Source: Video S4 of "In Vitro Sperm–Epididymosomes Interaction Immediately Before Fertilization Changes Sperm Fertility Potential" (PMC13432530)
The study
The authors isolate small extracellular vesicles (epididymosomes, epEVs) from cauda epididymal fluid pooled from five bulls. They incubate them in vitro with frozen-thawed bull sperm, also from the cauda epididymis, and then examine the sperm and use them for in vitro fertilization.

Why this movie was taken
It is an excerpt of a longer time-lapse (Video S2) following sperm and vesicles together at 1000 epEVs per sperm. Green is PKH67, a membrane dye used to label the epEVs; blue is Hoechst 33342, which stains sperm DNA. The grey background appears to be transmitted light. Selected sperm were in Talp-Sperm medium, in a 5 µl drop under a coverslip, on a Leica Thunder fluorescence microscope (63× objective). Single panel. Images were set at 4 s intervals, in consecutive 15 min videos over 3 h; which part this excerpt covers is not stated and no clock is printed. Scale bar 10 µm. The authors added dashed and solid white arrows to mark two categories of event.

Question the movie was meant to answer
How do the green-labelled vesicles behave around individual sperm over time?

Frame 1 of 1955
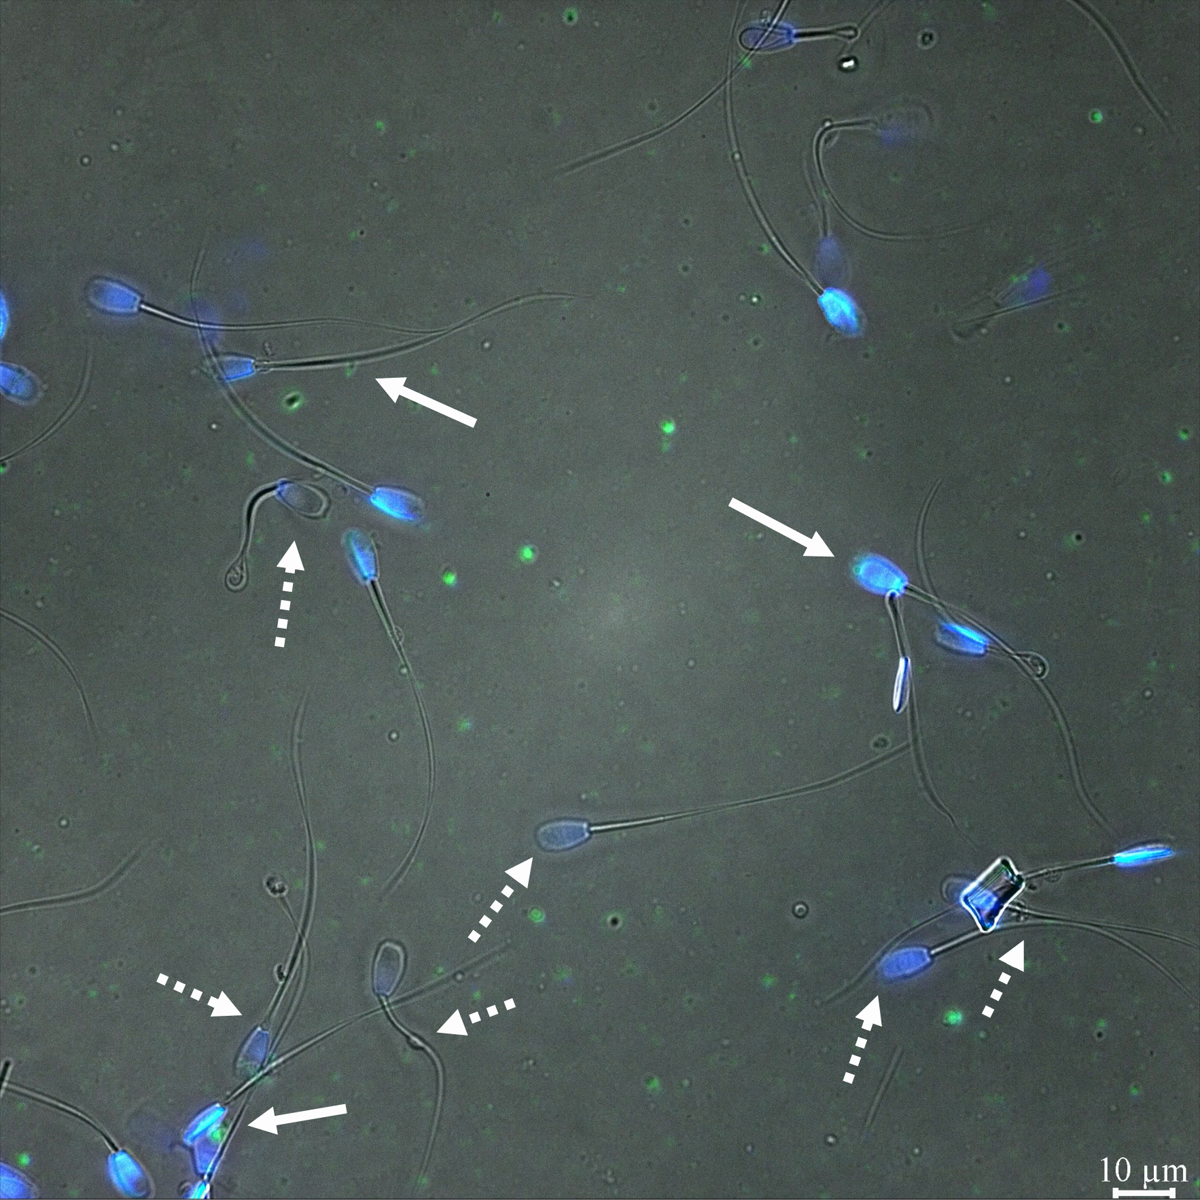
Sperm leaving the testis can make essentially no new transcripts or bulk protein, so they depend on the epididymis to remodel them. There, the epithelium releases epididymosomes, which other work shows can pass proteins, lipids and small RNAs to the sperm. This experiment recreates that encounter in a drop, asking whether PKH67-labelled vesicles merely pass a sperm, stay attached, or transfer dye-bearing membrane, and to which region: the acrosome-capped head, the mitochondria-packed midpiece or the rest of the flagellum.

At this moment most of the PKH67 signal is still in the medium, as scattered puncta, and most heads and tails carry no obvious label. Two possible contacts stand out: a spot at the front edge of one head, and a brighter one among the crowded heads at lower left. A single frame cannot separate binding from overlap. Individual small vesicles are below the resolution limit, so the larger puncta are probably clusters or dye aggregates.

Hoechst marks the compact nuclei; its uneven brightness partly reflects flat heads seen edge-on or out of focus, and perhaps differing dye access. Several flagella are bent or coiled, plausibly from freeze-thaw or osmotic stress. Motility cannot be judged yet, nor do the arrows reveal what their categories mean.

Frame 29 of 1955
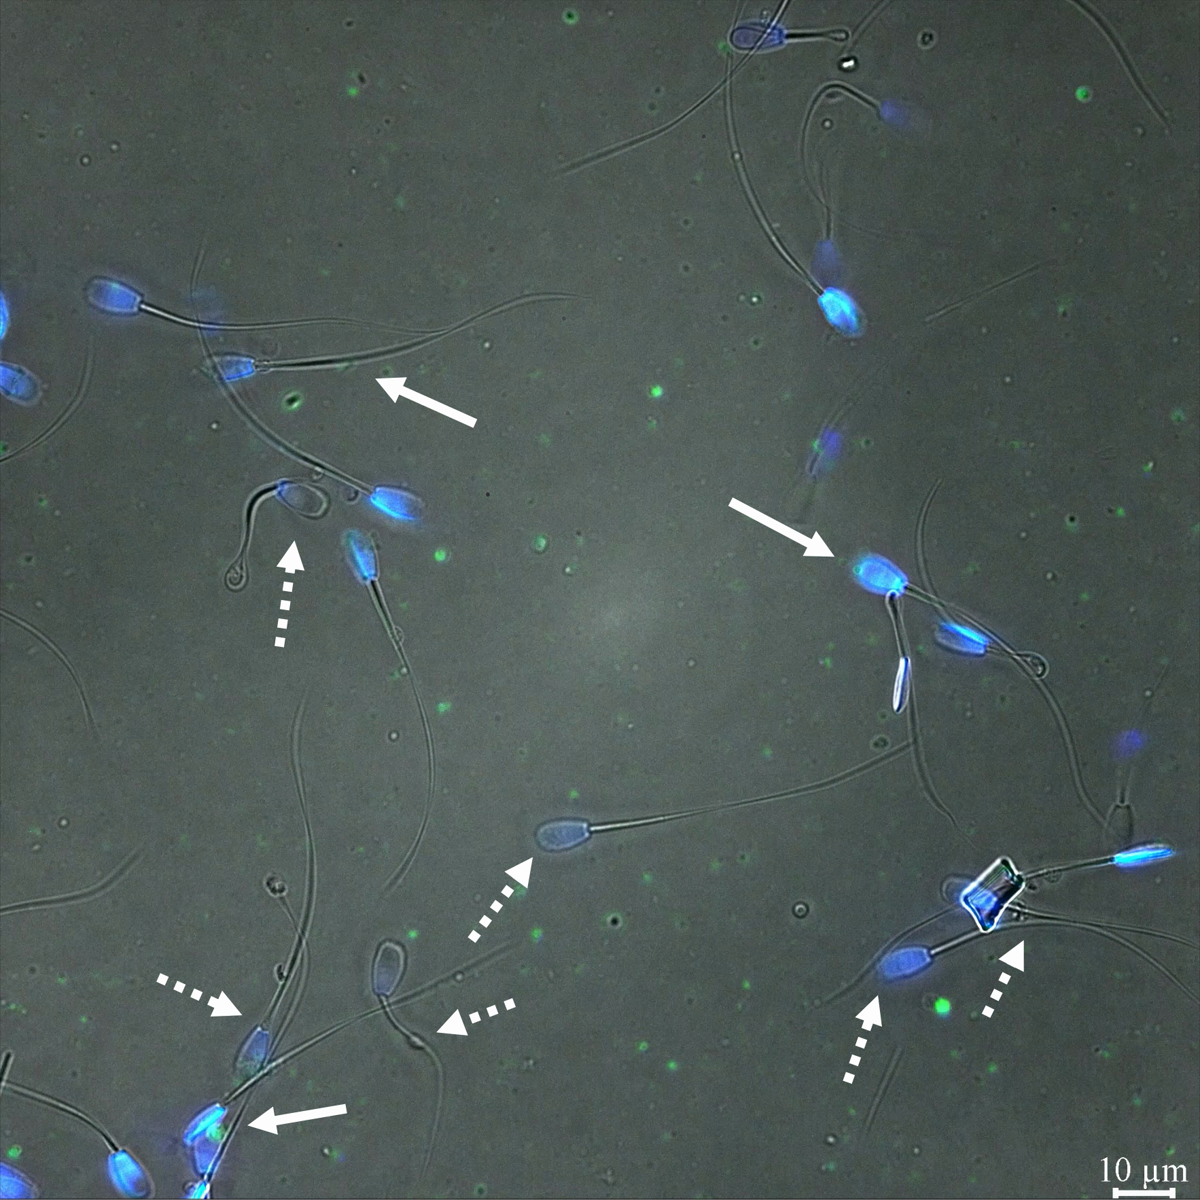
PKH67-labelled material now separates into a mobile pool and one that stays with sperm. Most free puncta are carried a short way in roughly the same direction, so fluid flow in the drop probably moves them more than diffusion does. The spot on the front of the solid-arrowed head and the bright one among the crowded heads stay put while neighbouring puncta shift, which favours attachment over chance overlap. A punctum on no visible sperm is equally still, though, so sticking to glass could also explain this.

The best new evidence is a free, out-of-focus sperm that travels some 40 µm with PKH67 puncta beside its head throughout. Its path differs from that of the puncta in focus, so it may be swimming feebly or riding a current at another depth. Co-movement suggests binding, not fusion or cargo delivery.

Most other sperm are immobile, probably adhered or damaged, although one hooked flagellum near the top reshapes. No head gains obvious label.

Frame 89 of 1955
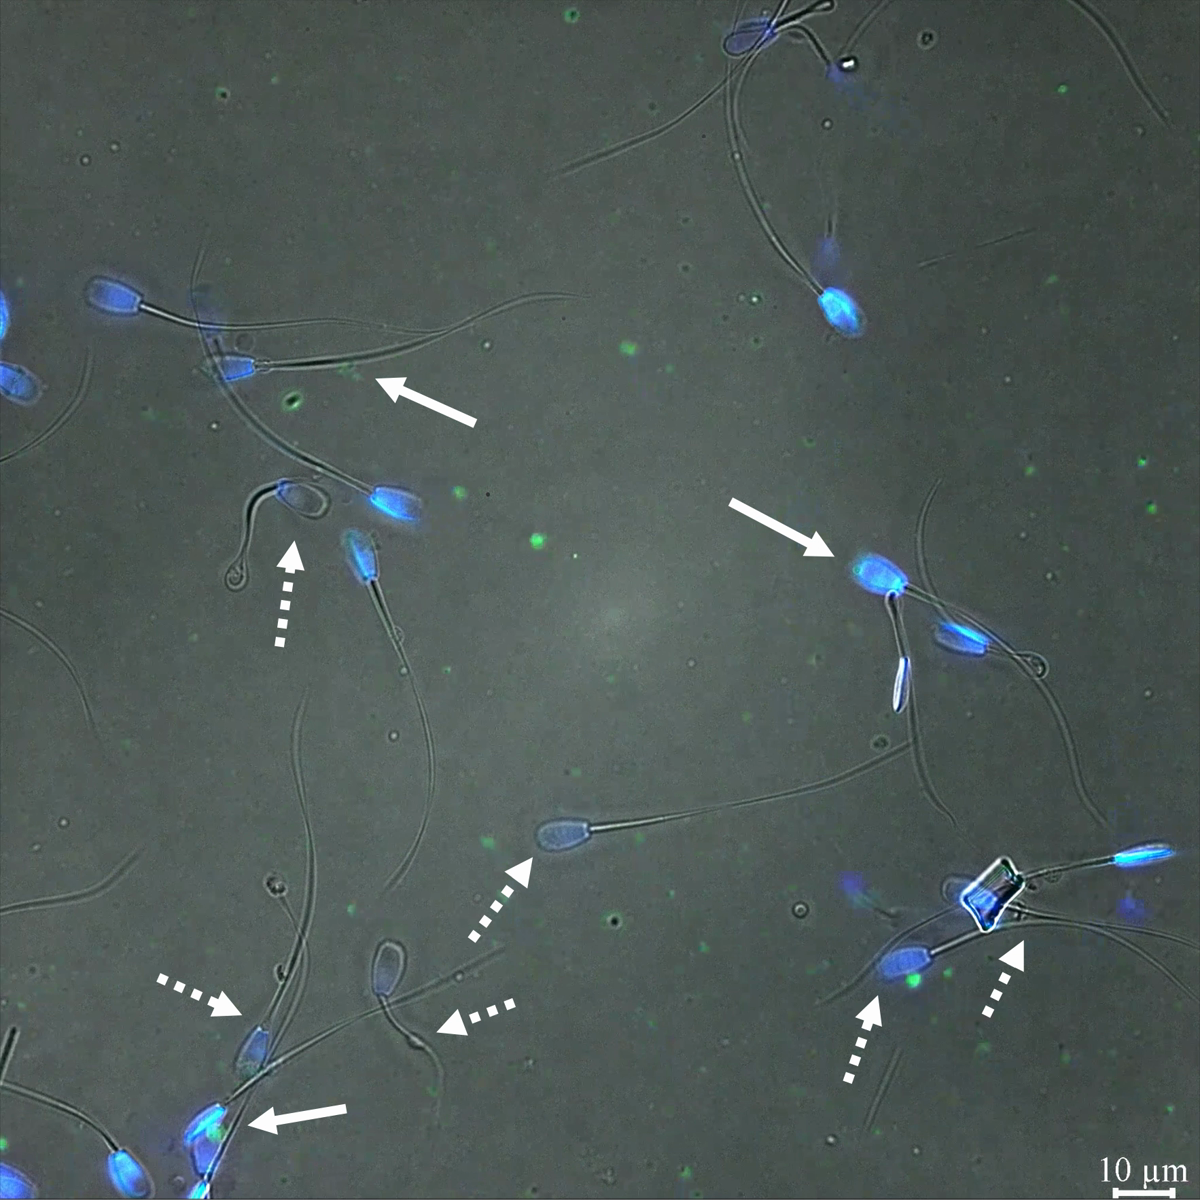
The attached PKH67 label persists on the solid-arrowed head and among the crowded heads, while another punctum is just reaching a sperm. The brightest free punctum drifts about 6 µm over the interval and now lies against a dashed-arrowed head. Other puncta drift along broadly similar paths, so flow probably delivered it. This is a possible first contact, and whether it stays will separate capture from passing by.

The free, out-of-focus sperm goes another 70 µm or so and still carries PKH67 puncta near its head. It leads with its head and trails its flagellum, as does a second blurred sperm; each Hoechst signal lags its transmitted-light outline, probably because the channels were captured in turn. The first moves roughly 12–17 µm per new image, about 4 µm/s if these are 4 s apart, over ten times faster than the in-focus puncta and not along their path. Slow swimming fits this well, though faster flow at another depth is possible. The puncta's persistence strengthens the case for binding.

Faint PKH67 material also lies beside the solid-arrowed flagellum, perhaps only overlapping it. No label visibly spreads over a head, so dye transfer is not shown.

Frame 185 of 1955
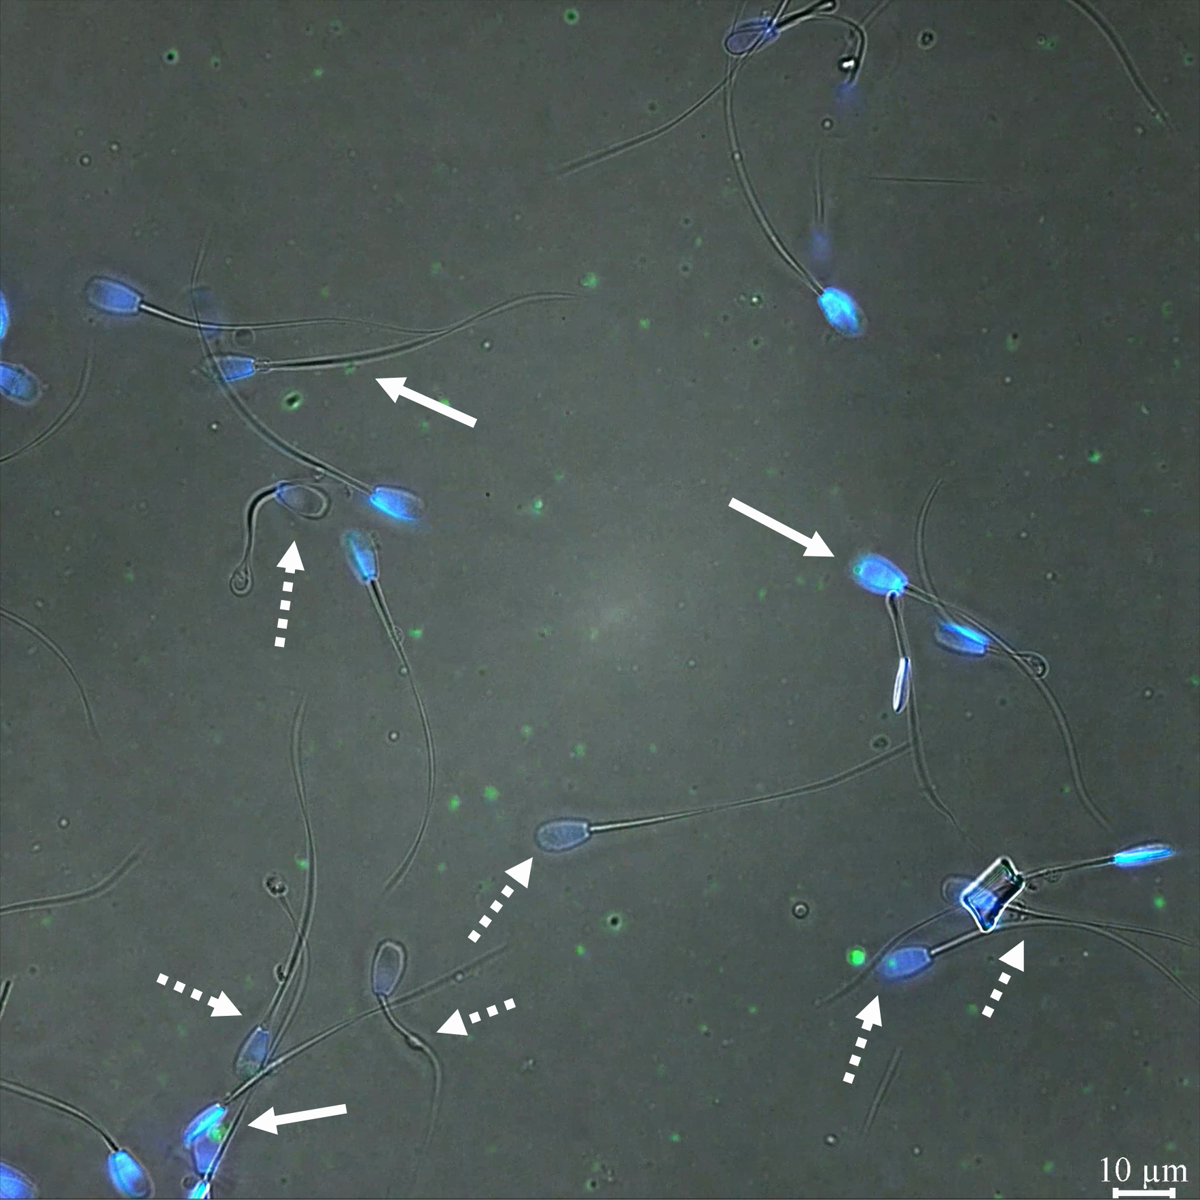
The PKH67 punctum that reached the dashed-arrowed head was not firmly captured: it passes over the head, lingers at its front tip, and by the end sits a few micrometres away. Its stop-start path covers only about 10 µm, so brief, weak contact is possible, but passage at a slightly different depth would look similar. A faint spot over the front of that head at the end could be residue or another passing punctum, so it is not evidence of transfer.

By contrast, label persists on the solid-arrowed head and among the crowded heads. A small punctum also remains at the solid-arrowed flagellum, making overlap less likely there. Solid arrows therefore probably mark lasting attachment and dashed arrows transient contact, though only one dashed site shows this clearly so far.

The blurred sperm that carried label leaves the field, its course bending by nearly a right angle. In-focus puncta meanwhile keep drifting slowly one way. A smooth arc at about 4 µm/s favours slow swimming over passive carriage, since mouse sperm that beat asymmetrically without rolling also swim in circles (PMC4354980); flow at another depth is not excluded.

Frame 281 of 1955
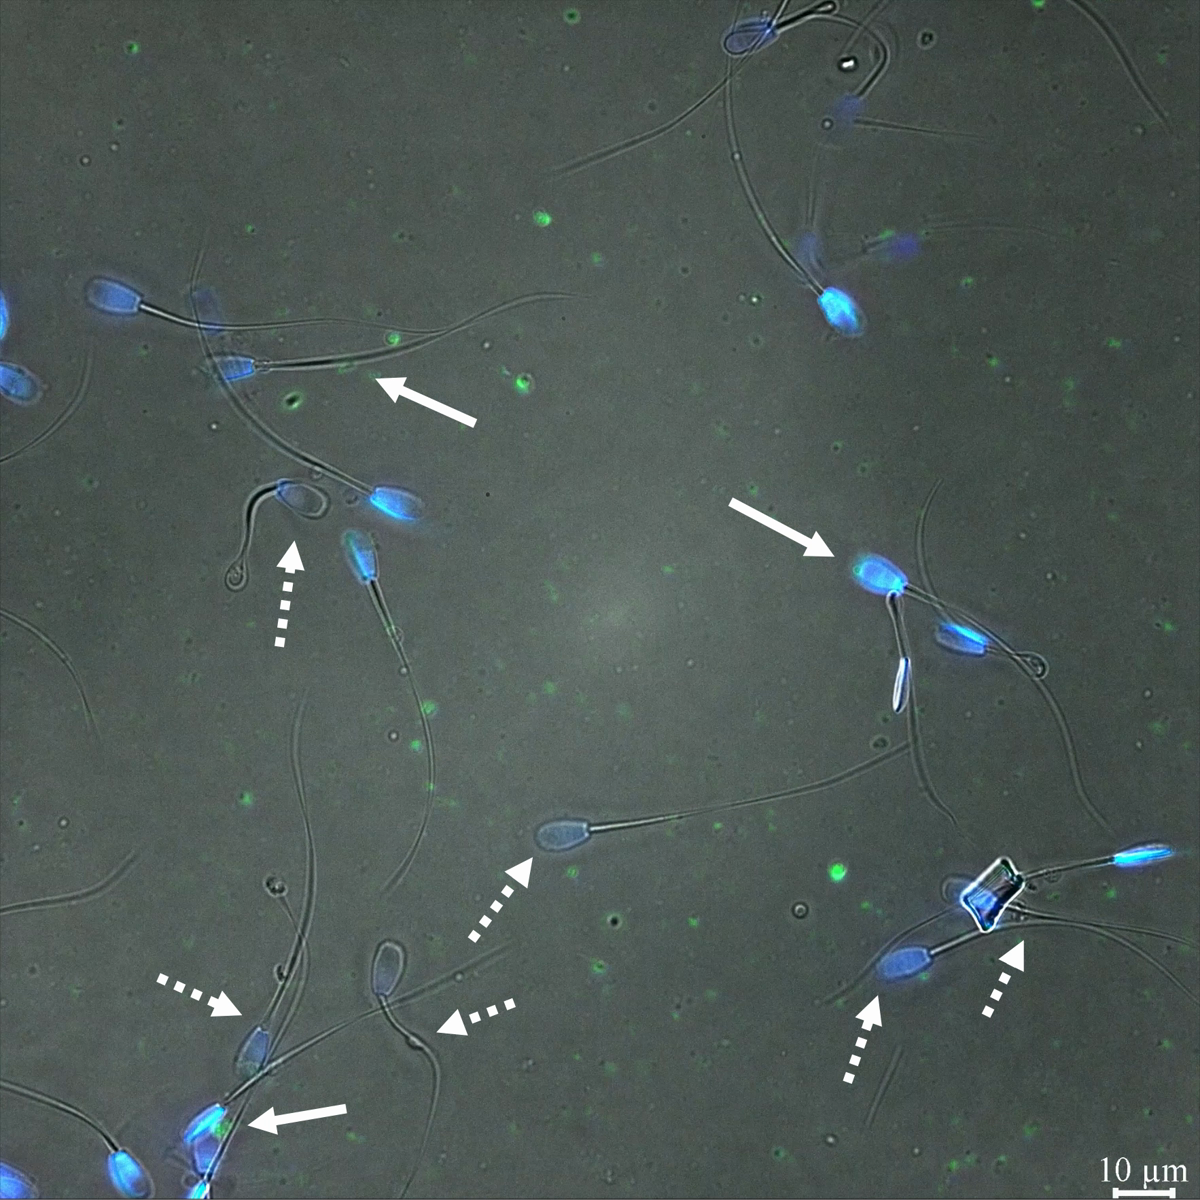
The brightest PKH67 punctum has now left the dashed-arrowed head for good: it drifts steadily to about 14 µm from where it paused, and the faint spot over that head has gone too, so neither left lasting label. Any contact was weak and reversible, supporting dashed arrows as marks of transient encounters, though passage at another depth remains possible.

Other free puncta move along similar paths, and several cross or reach flagella, including one passing the solid-arrowed tail. Flow keeps delivering vesicle material, yet most is not retained. The small label on that tail, and those on the solid-arrowed head and crowded heads, stay in place against this flow, strengthening the case for firm attachment. None spreads visibly into the sperm membrane.

Another blurred sperm enters with PKH67 material apparently at its head. It too travels head-first, about 15 µm per new image while in-focus puncta move only about 1 µm, so slow swimming is again the better reading. It could be the earlier carrier returning on a wide loop, but that cell was out of view for several images, so this is a guess.

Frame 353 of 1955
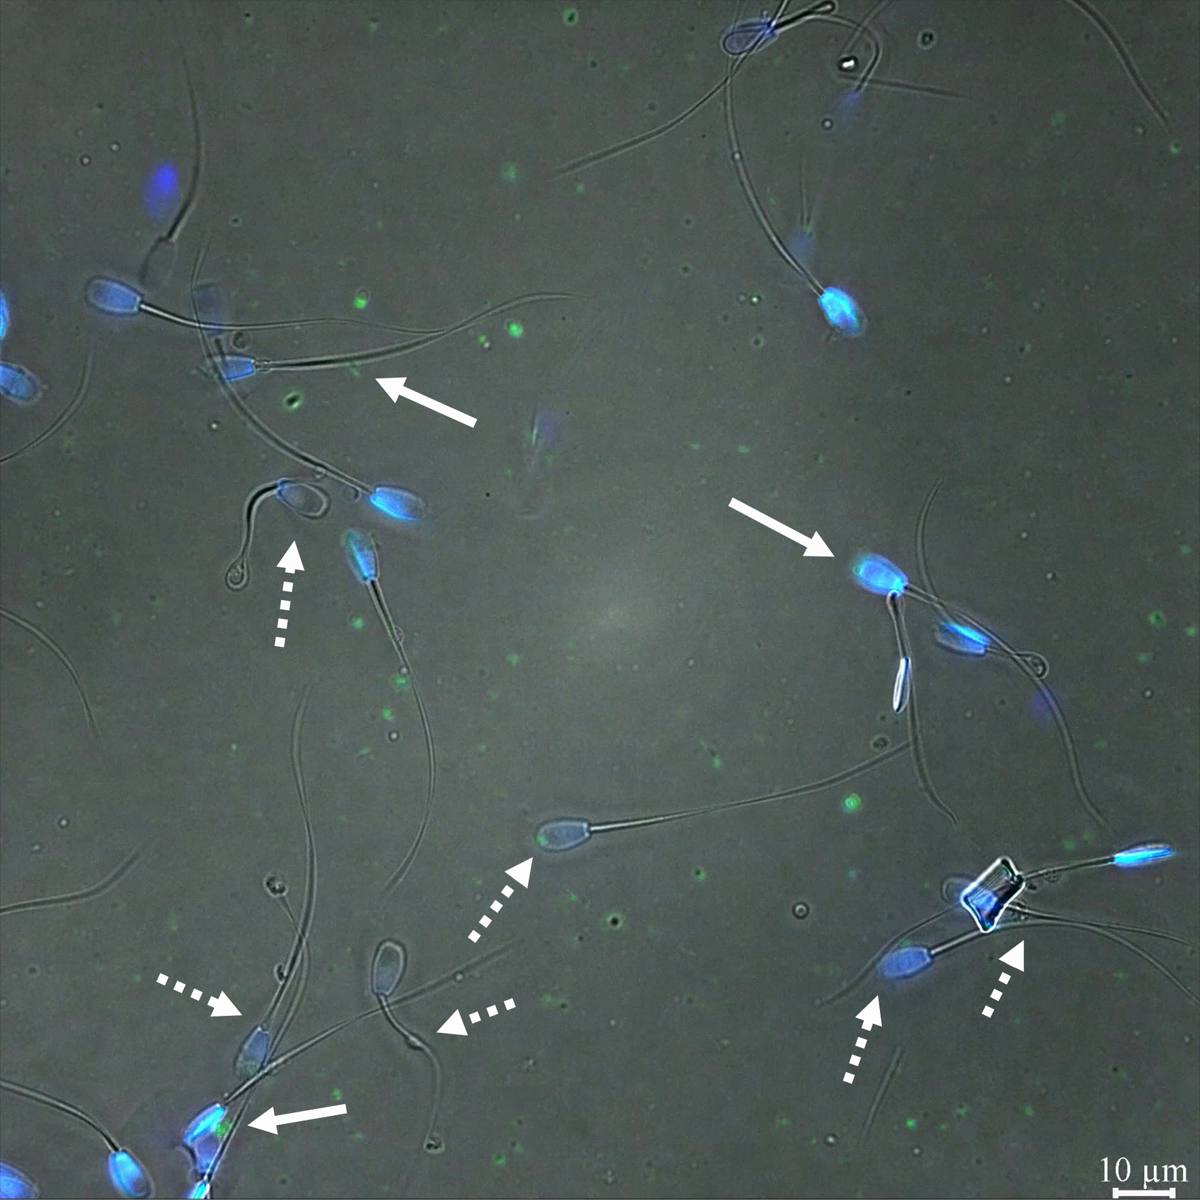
Two free sperm now travel head-first with their flagella trailing, at roughly 8–16 µm per new image and not along the slow drift of in-focus puncta, so slow swimming remains the better reading. The one carrying PKH67 goes about 70 µm, its path curving, and label stays near its head, favouring binding; a second enters without obvious label. The lag between channels prevents precise placement of label on such fast-moving cells, so head and neck cannot yet be told apart. Carriage by a faster layer of fluid is still possible.

Free puncta in focus drift the other way. One passes a flagellum near the solid-arrowed tail without being held, and the brightest moves a further 12 µm or so from the dashed-arrowed head. A faint new spot over another dashed-arrowed head could be a passing contact. Label at the three solid-arrowed sites persists without visible spread, so retention remains selective and dye transfer unproven.

